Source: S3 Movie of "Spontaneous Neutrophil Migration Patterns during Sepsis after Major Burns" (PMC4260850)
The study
The authors isolate neutrophils from blood of patients with major burns (with or without sepsis) and of healthy volunteers, load them into microfluidic devices, and measure their behaviour with no chemoattractant or in gradients of fMLP or LTB4, to look for links with sepsis.

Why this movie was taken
It shows human neutrophils from burn patients during sepsis in the no-chemoattractant condition (the frames are labelled "no chemoattractant"): the device holds only buffer (HBSS with 0.2% human serum albumin) and fibronectin. Cells are infused into a wide central loading channel, which appears to lie along the bottom edge of the frame (not labelled). Side channels 6 µm wide and 3 µm high, smaller than the cells, open from it; some are straight, others include a maze: a centred rectangle, an off-centred rectangle or a row of posts. Greyscale transmitted-light time-lapse with no fluorescent marker mentioned; 37°C, one image every 2 min, printed clock 0 to 120 min. Scale bar 20 µm.

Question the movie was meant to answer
What do neutrophils from these patients do in the device over 2 hours when no chemoattractant is present?

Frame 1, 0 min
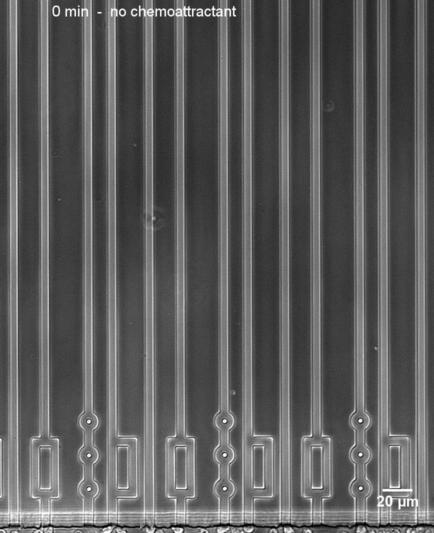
The system is a crowd of neutrophils, taken from the blood of burn patients during sepsis, resting beside channels narrow enough to mimic tissue gaps. Neutrophils normally circulate rounded and quiescent. When formyl-peptide or LTB4 receptors are engaged, they polarize: actin polymerization pushes out a front, myosin II contracts the rear, and the soft, lobed nucleus lets the cell squeeze through spaces smaller than itself. Here the fibronectin offers integrins a ligand, and the 6 by 3 µm channels force any entering cell to deform and fill the lumen. The mazes near the entrances, with rectangles or posts, make a moving cell choose a branch and show whether it keeps its direction.

With no chemoattractant supplied, nothing outside should tell the cells to leave, so any entry would have to come from spontaneous polarization, prior activation in the patient, or signals the cells release themselves. Unprimed neutrophils would be expected mostly to stay put.

At 0 min the side channels and mazes hold no recognizable cell. Rounded, refractile outlines crowd the strip along the bottom edge, probably neutrophils in the loading channel, though too little of it is in view to judge their shape or activation. Migration into the channels has therefore not visibly begun, which gives a clean baseline.

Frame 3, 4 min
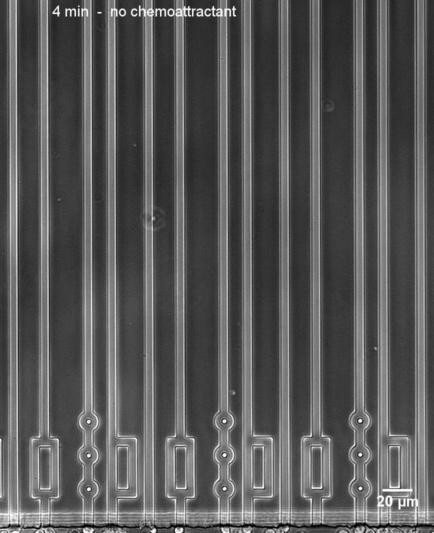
No neutrophil has entered the side channels yet: the straight lumens, rectangles and post rows are all still empty at 4 min. In other work, neutrophils already migrating in similar channels cover roughly 10 to 20 µm per minute, so a cell that had polarized and entered at the start would by now be inside or beyond its maze. The absence therefore suggests that the cells are not yet committed to entry. It does not show quiescence, because adhering to fibronectin, building an actin front and wedging the nucleus into a 3 µm high opening can take several minutes.

Along the loading-channel edge the rounded outlines have changed arrangement, and a few bright ones now sit near channel mouths. The cells there are being repositioned, but settling or residual flow after loading could do this as easily as crawling, and too little of each cell is in view to tell.

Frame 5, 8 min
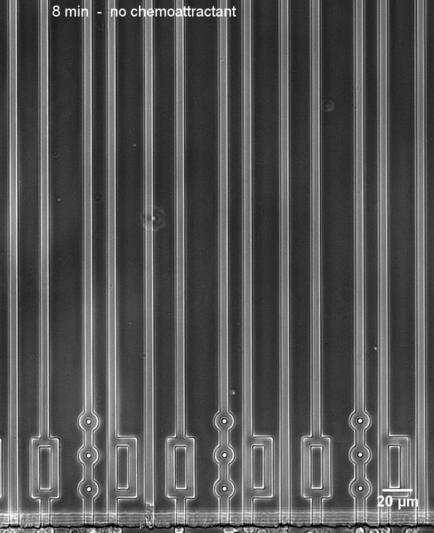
The first neutrophil is now pushing into a side channel without any supplied chemoattractant. At 8 min a granular body with an irregular leading end occupies the base of one straight channel, reaching roughly 15 µm past the mouth; at 6 min that stretch was still empty. The cell therefore advanced its front at about 7 µm per minute or more, and the soft, deformable body now fills the narrow lumen.

An advance this fast suggests the neutrophil had already polarized, probably with actin polymerization driving the front and myosin II squeezing the rear and nucleus through the opening. Residual flow could also have pushed it in, and one position cannot rule that out; continued progress with a changing front would favour crawling. If it is crawling, prior activation in the patient or signals from neighbouring cells are plausible triggers. All the mazes and the other channels remain empty, so entry is so far a single-cell event.

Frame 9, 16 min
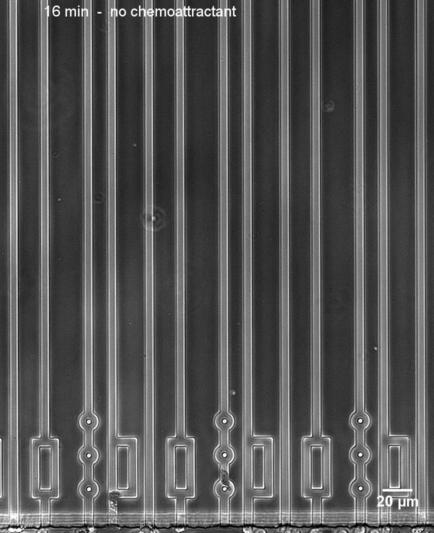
Several neutrophils are now probing the channels without supplied chemoattractant, and they behave differently. The first entrant stayed at its channel base at 10 min, drew back toward the mouth by 12 min and was gone by 14 min, so its entry was exploratory. Another cell appeared at the base of a centred-rectangle channel at 14 min and had also gone by 16 min, probably by backing out.

A third neutrophil has occupied an off-centred-rectangle channel since 10 min, its front creeping only about 10 µm to the fork by 16 min. A fourth had only its tip in the base of a post-row channel at 14 min, about 10 µm past the mouth; by 16 min its whole body has squeezed in and its front is past the first post, an advance of about 30 µm in 2 min.

Retreat alongside advance in neighbouring channels argues against shared flow and favours active crawling. Without an imposed gradient, actin fronts probably form and collapse spontaneously, so polarity can reverse. Prior activation in the patient could lower the threshold for this, but the movie cannot show that.

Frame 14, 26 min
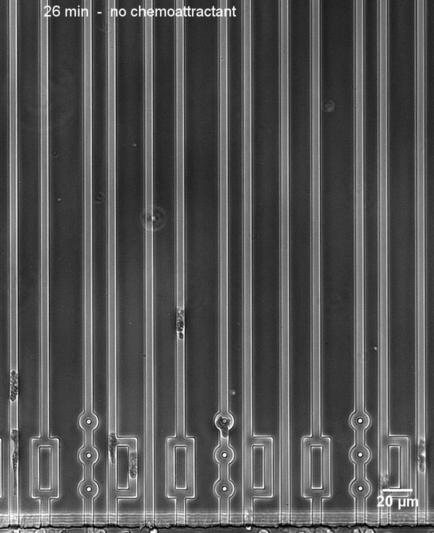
Spontaneous motility has now become sustained, directional migration in several neutrophils, with no supplied gradient; about eight occupy side channels at 26 min. The fastest entered a centred-rectangle maze at 18 min, took one branch, left by 24 min and then ran up the straight lumen at roughly 20 µm per minute. Such persistence suggests a stable actin front and contractile rear, with confinement helping to hold that polarity.

Polarity remains unstable elsewhere. In the post row, a neutrophil reached the third post by 20 min and backed to the first by 24 min; one is at the third again at 26 min, probably the same cell reversing twice, though a replacement is possible.

In an off-centred maze, the earlier slow cell creeps along the longer route while a newcomer takes the shorter one. Two neutrophils also climb one straight channel in tandem, the follower drawn out thin. Self-released LTB4 could recruit followers, but independent entry is equally possible. These divergent paths further weaken a flow explanation.

A ninth cell has so far put only a short front, about 13 µm long, into the base of another off-centred channel, while a bright rounded body sits just outside that mouth.

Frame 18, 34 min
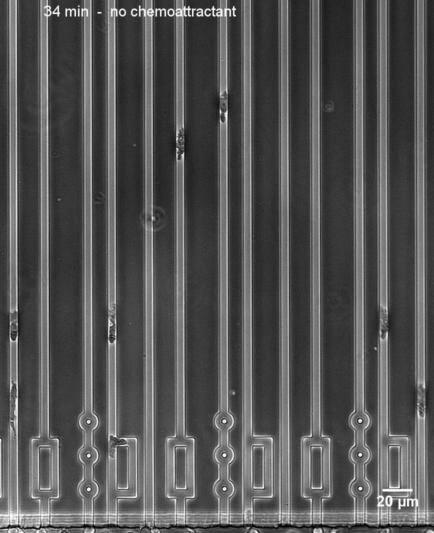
The same eight neutrophils remain in the channels at 34 min and no new cell enters, so this interval shows migration maturing within an early-moving subset. Seven have moved farther from the loading channel. The post-row cell, which seemed to reverse earlier, has cleared the last post and runs at about 25 to 33 µm per minute, overtaking the centred-rectangle cell, which slows from about 17 to 11. Both straight-channel leaders manage only about 4 to 5. Such a spread probably reflects differences in actin-front strength, rear contraction and adhesion.

In the straight channel, the follower touches the leader at 30 min, then lags on a thin tail, probably because its rear detaches poorly from the fibronectin. This gives no clear support for recruitment by LTB4.

The slow cell in the off-centred maze reaches the exit junction and starts a front into the outgoing channel at 32 min. By 34 min that front has withdrawn and a process points back down the shorter branch, suggesting competing fronts without a gradient to settle direction. The ninth cell's front, at the base of another off-centred channel, likewise stretches to about 17 µm at 32 min and falls back to about 12 by 34, so that cell remains uncommitted.

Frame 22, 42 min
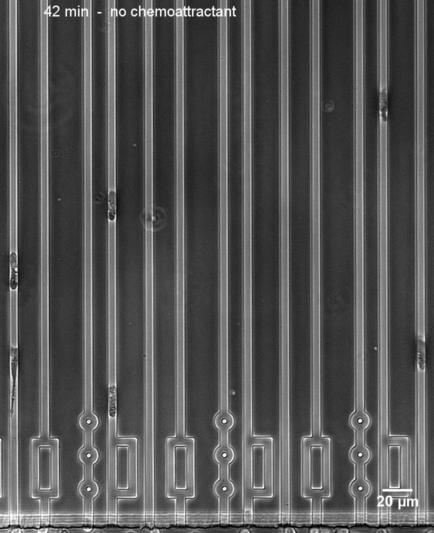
The early-moving neutrophils keep their outward polarity without a supplied gradient, and no new cell enters. The post-row and centred-rectangle cells run out of view past the far end by 38 and 40 min. The latter recovers from about 11 to 20 µm per minute, so its slowing was transient. Another cell, from an off-centred maze, also rises from about 11 to 25 and then holds near 20, while both straight-channel leaders stay near 5. Speed therefore varies both within and between cells.

The hesitant neutrophil at the maze junction has resolved its competing fronts: by 36 min the downward process is gone and one front fills the outgoing channel. The rear then clears the corner by 40 min, probably by myosin contraction.

The tandem follower shows poor front–rear coordination. Its front shoots out about 30 µm between 34 and 38 min while its tail gains only a few micrometres, so the body thins to a narrow neck. The front then recoils about 15 µm by 40 min as the tail creeps on. Extension outrunning the rear supports a strongly adherent tail, but the recoil shows that the front's grip also gave way or its protrusion collapsed. The ninth cell's short front still waits at its channel base.

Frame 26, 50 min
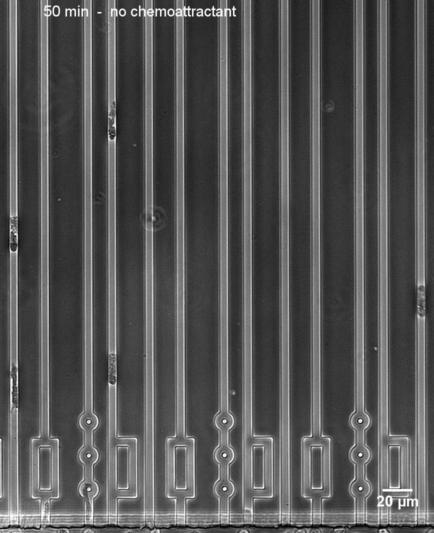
The crowd in the loading channel begins sending cells in again, ending the pause in entry: from 44 min a thin process grows into the base of one post row and reaches the first post by 48 to 50 min, and by 46 to 50 min another probes a centred-rectangle entrance. They join the short front that has waited in an off-centred channel base since 26 min. The slender shape suggests actin-driven fronts leading while the bulky nucleus lags, so none of the three cells is committed.

Among the earlier migrants, the fast off-centred-maze cell leaves view by 48 min at about 15 µm per minute. The upper of two cells in another off-centred channel stretches to about 33 µm by 48 min, then shortens as its rear jumps 18 µm in 2 min, consistent with sudden rear release and contraction. The hesitant neutrophil and the straight-channel leaders creep outward at only about 3 to 4 µm per minute.

The tandem follower's front withdraws about 15 µm by 46 min and its thinned body refills, while its leader moves away. Its front then regains a few micrometres. Weak front attachment now seems as important as an adherent rear.

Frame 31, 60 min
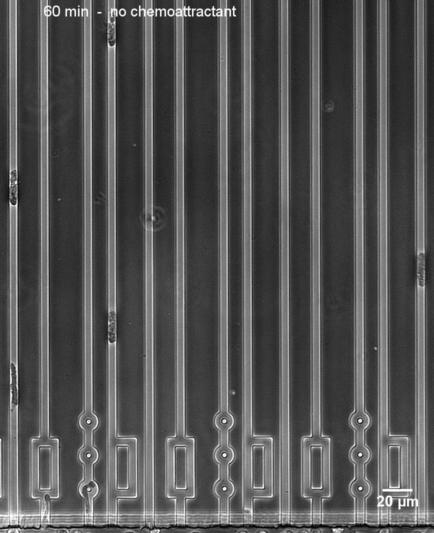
The migrating neutrophils keep their outward polarity with no supplied gradient, but they now advance in two modes. The leading cell in the off-centred-maze channel moves about 65 µm in 10 min, in pulses. Its front surges about 20 µm by 52 min and again by 56 min, and the body then shortens as the rear catches up. This repeated stretch and shortening supports the earlier idea of episodic rear release, probably alternating actin-driven extension with myosin contraction. The formerly hesitant cell behind it and the two straight-channel leaders glide at about 2 to 3 µm per minute with nearly constant length, so their fronts and rears are better coupled, though slow.

The tandem follower is stalled: its elongated body gains almost nothing, so polarized shape alone does not give net movement.

At the entrances, all three slender fronts persist without committing. The centred-rectangle process inches to the fork, the post-row tip reshapes around the first post, and the one in the off-centred channel holds at about 14 µm. The bulk of each cell, probably including the nucleus, has not followed.

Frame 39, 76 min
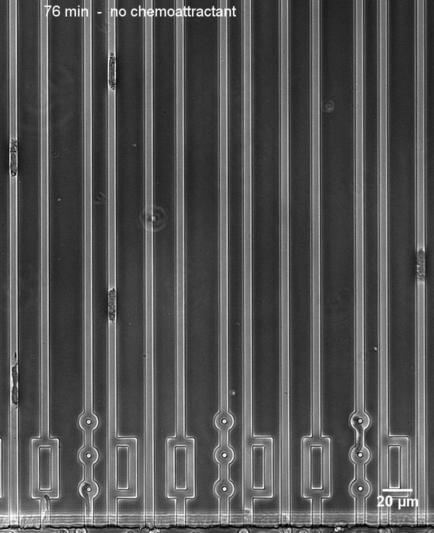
The outward migrants are now losing their polarity, so the steady gliding at 60 min did not mark a fixed direction. The leader in the off-centred-maze channel partly leaves view at the far edge at 62 to 64 min, then reverses and travels back roughly 55 µm by 70 min before creeping outward again from 72. Between 60 and 72 min the cell below it advances about 20 µm, then backs up about 5 µm by 76 min. Opposite movement within one lumen is hard to explain by flow and favours crawling, probably with a new actin front forming at the former rear.

One straight-channel leader slips back about 12 µm at 68 min and recovers by 70; the other has been stalled since 62, like the tandem follower.

Entry meanwhile continues. A neutrophil enters another post row at 68 min, is at the first post at 70 and extends to the third by 76. Another pushes a front into a straight channel at 64 min, reaches about 25 µm in at 68 to 70 min, then withdraws to about 14 µm by 74 and is out by about 76, a complete probe and retreat in 12 min. The three older slender fronts remain uncommitted.

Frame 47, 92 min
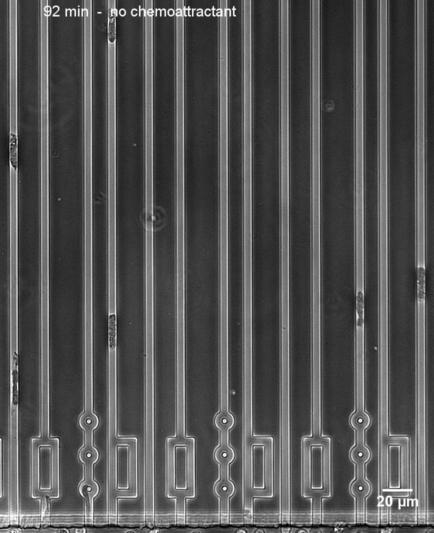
The neutrophils keep changing direction without a supplied gradient, and a late entrant repeats the early cells' course of fast outward migration followed by a stop. That cell squeezes past the third post by 78 to 82 min and runs up the lumen at about 7 µm per minute, reaching roughly 13 between 84 and 86 min while its body stays near 25 µm long. Such a constant length suggests actin-driven extension well matched to myosin-driven rear retraction. From 86 min it gains only a few micrometres, so its migration has stalled.

In the off-centred-maze channel the cells diverge: the leader gains about 30 µm outward while the one below backs up about 18 µm. A straight-channel leader also retreats about 12 µm, and the other goes out, slips back and gains little. Each cell probably forms and relocates its own front, though weak adhesion could allow some slipping.

The tandem follower remains stalled, all three slender entrance fronts are still uncommitted, and no new cell enters.

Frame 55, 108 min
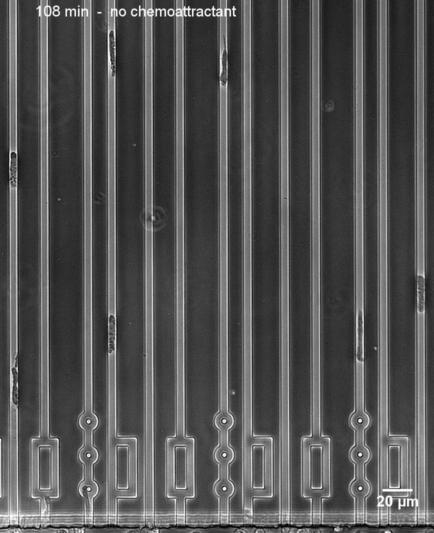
The neutrophils have shifted largely to moving back toward the loading channel. The late entrant's stop was only a pause: it surges about 15 µm outward by 94 min, then by 100 min has reversed, and it retreats some 33 µm by 108 min, its body drawn out to about 34 µm. A new front has probably formed at its former rear. The off-centred-maze leader also comes back about 20 µm and lengthens, and the straight-channel leaders retreat about 13 and 6 µm.

In another post-row channel, a neutrophil appears from the far end at 100 min and travels inward at about 4 µm per minute, probably an earlier emigrant returning.

The shared direction makes weak backflow harder to dismiss, but unequal speeds, changing lengths and near-stationary cells in the same lumens still favour crawling. LTB4 released by the crowd could draw cells back, though this is a guess. The tandem follower and slender entrance fronts stay put, and no cell enters from the loading channel.

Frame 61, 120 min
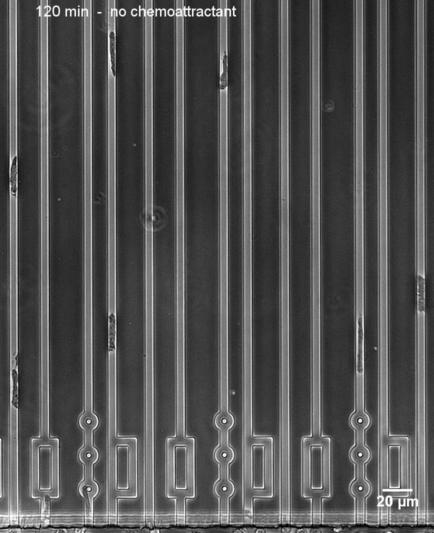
The migrating neutrophils largely stall over the last 12 min, while small bursts of actin-driven extension and rear contraction continue toward the loading channel. The late entrant's inward front first withdraws about 3 µm, surges roughly 12 µm between 112 and 114 min, then stops; its rear barely follows, leaving the cell stretched to about 39 µm. The returning post-row cell instead gains only about 3 µm while its thin tail draws in and its body shortens, probably by myosin contraction. One straight-channel leader slips back another 3 to 6 µm; the other and the off-centred-maze pair hardly move. Such uncoordinated timing weakens the backflow explanation.

The tandem follower and slender entrance fronts stay put, and no cell enters. Over 2 hours, then, some of these neutrophils migrated without supplied chemoattractant, reversing and pausing repeatedly. This fits spontaneous polarization, possibly primed in the patient, but only comparison with other donors could link it to sepsis.

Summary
Neutrophils crawl by coupling actin-driven extension at the front to myosin-driven contraction at the rear; neither is labelled here, so these mechanisms are inferred from shape and movement. No supplied gradient sets the direction, yet a subset polarized and entered channels smaller than themselves. The side channels were empty until the first cell probed one at 8 min and withdrew by 14 min. About eight cells occupied channels by 26 min, with a ninth holding a short front at an entrance. They passed the mazes and travelled on at very different speeds, from about 3 to 33 µm per minute, and three left view between 38 and 48 min. The rest crept or pulsed outward until about 60 min. From 62 to 76 min several stalled or reversed, one cell probed a straight channel and backed out, and a late cell entered a post row and ran outward until 86 min. Between 92 and 108 min movement turned mainly toward the loading channel, and a cell came in from the far end. By 120 min most cells had nearly stalled.

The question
Without supplied chemoattractant, some of these neutrophils migrate spontaneously: they enter narrow channels, negotiate mazes, pause, speed up and reverse. For this field the answer is clear. Channels are empty at 0 min, entrants are in mazes at 16 min and well outward by 42 min, a late entrant is at the third post at 76 min, and inward-shifted cells remain at 120 min. Opposite movements within one channel make flow an unlikely main cause.

The wider question is answered only partly. The loading channel is mostly out of view, so the migrating fraction is unknown. Self-released signals are not excluded. In an earlier side-channel device, neutrophils did not migrate through the channels when fMLP was absent (PMC2912851), so migration here is notable. But spontaneously moving neutrophils have also been tracked in healthy blood, faster than in septic blood (PMC6177179). Without healthy or non-septic burn donors in the same condition, nothing here ties the behaviour to sepsis.

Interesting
1. Late inward shift (92 to 108 min). Several cells turned toward the loading channel, and one came in from the far end. The crowd may release LTB4, or polarity may simply flip at random. Confidence is low: few cells, fast ones had left view, and weak backflow remains possible. Test with tracer beads, an LTB4-receptor antagonist and fewer loaded cells.

2. A polarized but stalled follower. Its front shot out about 30 µm by 38 min, recoiled between 38 and 46 min, and the cell then stayed elongated with almost no net movement to 120 min. The stall is certain; poor front grip combined with a sticky rear is a moderate guess. Test by varying fibronectin, blocking β2 integrins and imaging adhesion and myosin.

3. Fronts that never commit. Three slender processes held channel entrances until the end, one from about 26 min and two from about 44 to 50 min. The nucleus may be the obstacle, or contraction too weak; confidence is low to moderate. Test with a live nuclear dye, taller channels and myosin inhibition.

